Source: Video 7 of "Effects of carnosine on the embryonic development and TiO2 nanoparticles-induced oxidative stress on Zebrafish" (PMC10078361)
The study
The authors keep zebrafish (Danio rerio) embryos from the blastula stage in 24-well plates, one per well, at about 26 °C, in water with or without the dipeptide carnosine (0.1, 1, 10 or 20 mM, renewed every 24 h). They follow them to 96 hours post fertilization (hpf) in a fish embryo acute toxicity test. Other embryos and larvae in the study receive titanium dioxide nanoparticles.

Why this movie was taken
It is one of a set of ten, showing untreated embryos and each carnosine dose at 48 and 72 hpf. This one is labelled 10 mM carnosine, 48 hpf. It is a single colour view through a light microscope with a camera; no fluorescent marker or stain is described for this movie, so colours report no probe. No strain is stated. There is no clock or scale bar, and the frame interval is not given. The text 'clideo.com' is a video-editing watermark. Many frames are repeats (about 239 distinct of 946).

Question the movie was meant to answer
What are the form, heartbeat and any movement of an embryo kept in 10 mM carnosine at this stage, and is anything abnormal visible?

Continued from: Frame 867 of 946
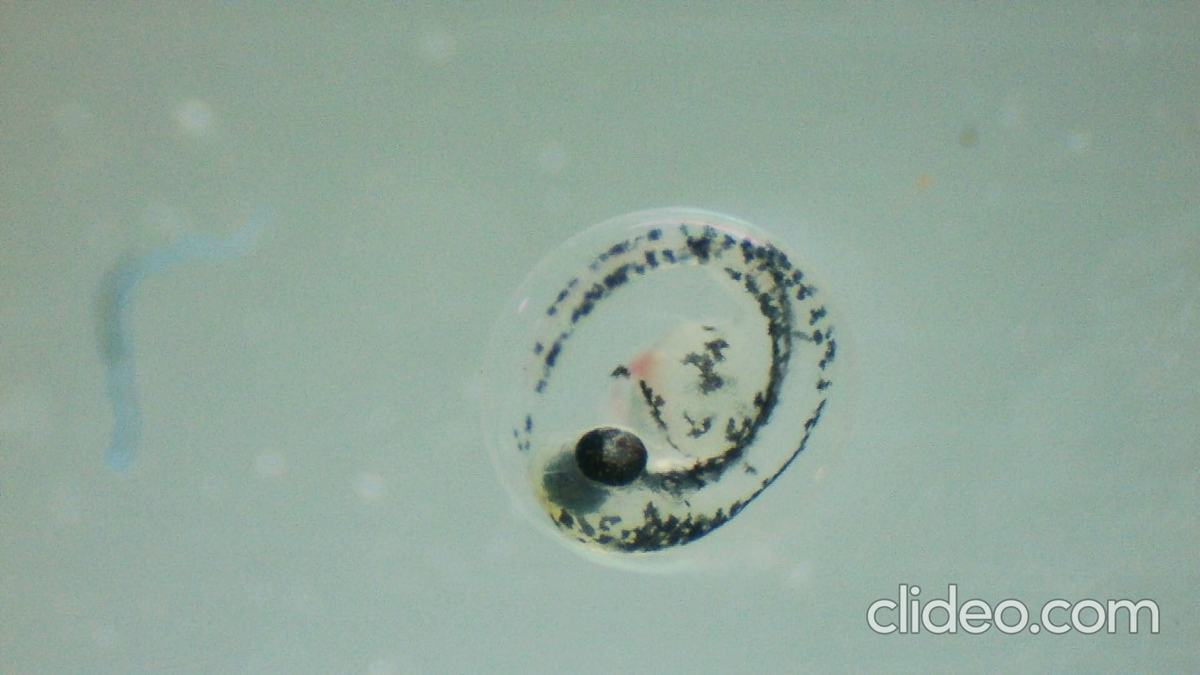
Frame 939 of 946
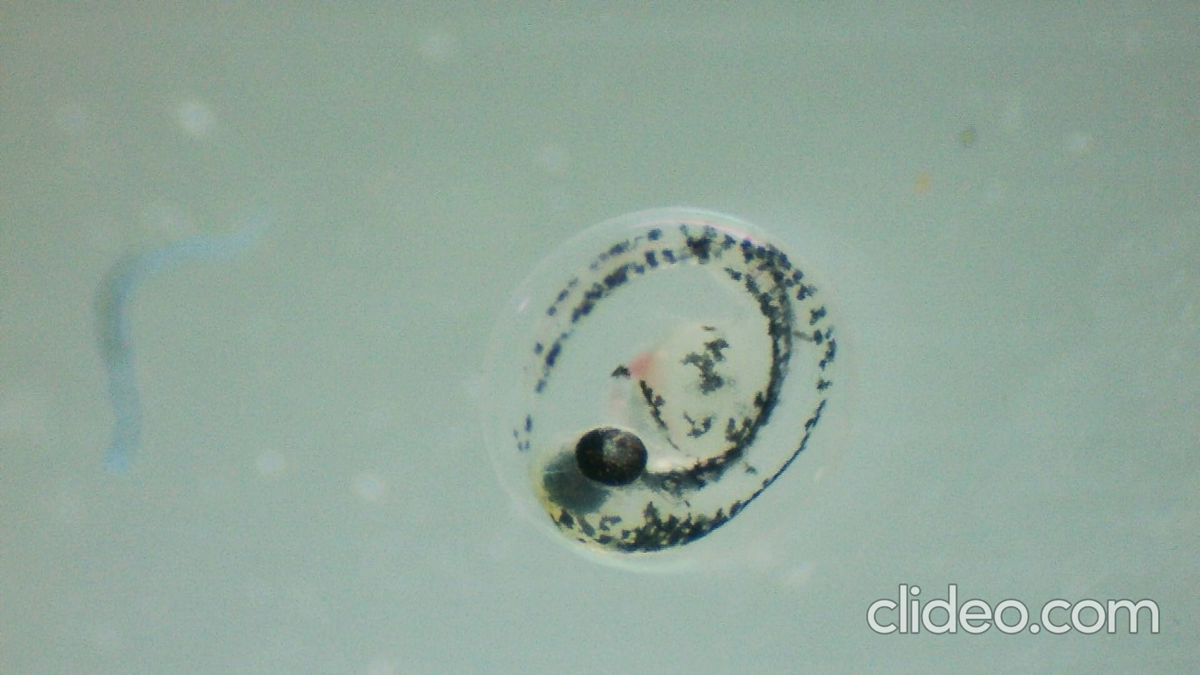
The heart keeps beating to the end of the recording. Blood fills the yolk-side chamber, then appears beside the eye, and ends back toward the yolk as a faint column, while the neighbouring melanophores hold still. Each new view now comes about one beat after the last, so the cycle appears drawn out, like a wheel under a strobe; the heart has not slowed on this evidence. The patch on the yolk stays tinted.

Over the whole movie, this embryo in 10 mM carnosine shows a regular heartbeat of 10 to 11 frames with two chambers filling in opposite phase, well-developed pigment, a free tail and translucent tissues, with no bend of the resting trunk or tail and no gross malformation. Beats per minute, stroke volume, mild pericardial oedema and the capacity to move on stimulation remain unresolved. One embryo cannot show whether carnosine changed any of these, only that this one was alive at this dose, still inside its chorion.

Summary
This zebrafish embryo lives on its yolk inside a closed chorion, while its heart draws venous blood from over the yolk and pumps it toward the gill arches and body. The heart is visible through the haemoglobin tint of its blood. A tinted patch persists at the front of the yolk, and between it and the eye two pools of blood fill in strict alternation from frame 1 to 939. The yolk-side pool is probably in the atrium and the eye-side pool in the ventricle, since the venous atrium and arterial ventricle are distinct by 48 hpf [PMC7914448]; chamber walls are not resolved. Blood is mainly beside the eye at frames 65, 327 and 747, and on the yolk side at 249 and 409. Each beat lasts about 10.5 file frames, steady over the first 150 frames, and later views fit nearly the same period. New views thin out from every 2 to every 8–10 frames, so late beats cannot be counted individually. The yolk-side pool is filled for about two-thirds of each beat. The trunk and tail do not bend, the pigment pattern is stable and the embryo does not hatch.

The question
The movie answers much of it. Form is clear throughout: pigmented eyes, translucent tissues, a free tail passing the head, and no gross malformation. The curled posture and faint pericardial border leave subtle axis defects and mild oedema unresolved. The heartbeat is present throughout, regular where views are dense, with coordinated emptying of one chamber into the next and no visible arrest. Its rate per minute needs the frame interval, which is not given, and output cannot be measured. No body movement is seen, which does not show paralysis, because no stimulus is described; a very brief twitch late on could fall between views. The control and the 0.1, 1 and 20 mM embryos at 48 hpf are also still in their chorions, so being unhatched is not peculiar to this dose. Single embryos cannot show an effect, or lack of effect, of carnosine.

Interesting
First, this heart may be slower than others in the set. Its beat takes about 10.5 file frames, against about 6 in the 0.1 and 1 mM movies at 48 hpf, which have nearly the same length and pattern of repeated frames. If all share one frame rate, it beats at a little under 60% of their rate. Confidence is low for a real difference and very low for a carnosine effect, because frame rate and temperature during filming are unknown, the control was filmed differently, and each dose has one embryo. Timed recordings of many siblings at a controlled temperature would test it.

Second, the patch on the yolk pulses faintly in the opposite phase to the yolk-side chamber, so it is probably venous blood that builds up during atrial contraction and drains as the atrium relaxes, perhaps with slight backflow. Confidence is moderate for the pulse and low for backflow; high-speed imaging of labelled red cells and myocardium would decide.

Third, the head has a yellowish cast, possibly xanthophores, and many melanophores look broad, suggesting dispersed melanin. If so, pigmentation may be rather advanced for 48 hpf at about 26 °C, roughly 41 hours at 28.5 °C by the standard conversion. The control, 1 and 20 mM embryos look similar, so neither feature points to carnosine. Light alone disperses melanin in 2-day embryos [PMC3906139], so microscope light could explain the broad cells. Dose-matched embryos compared after dark adaptation would test for any remaining difference.

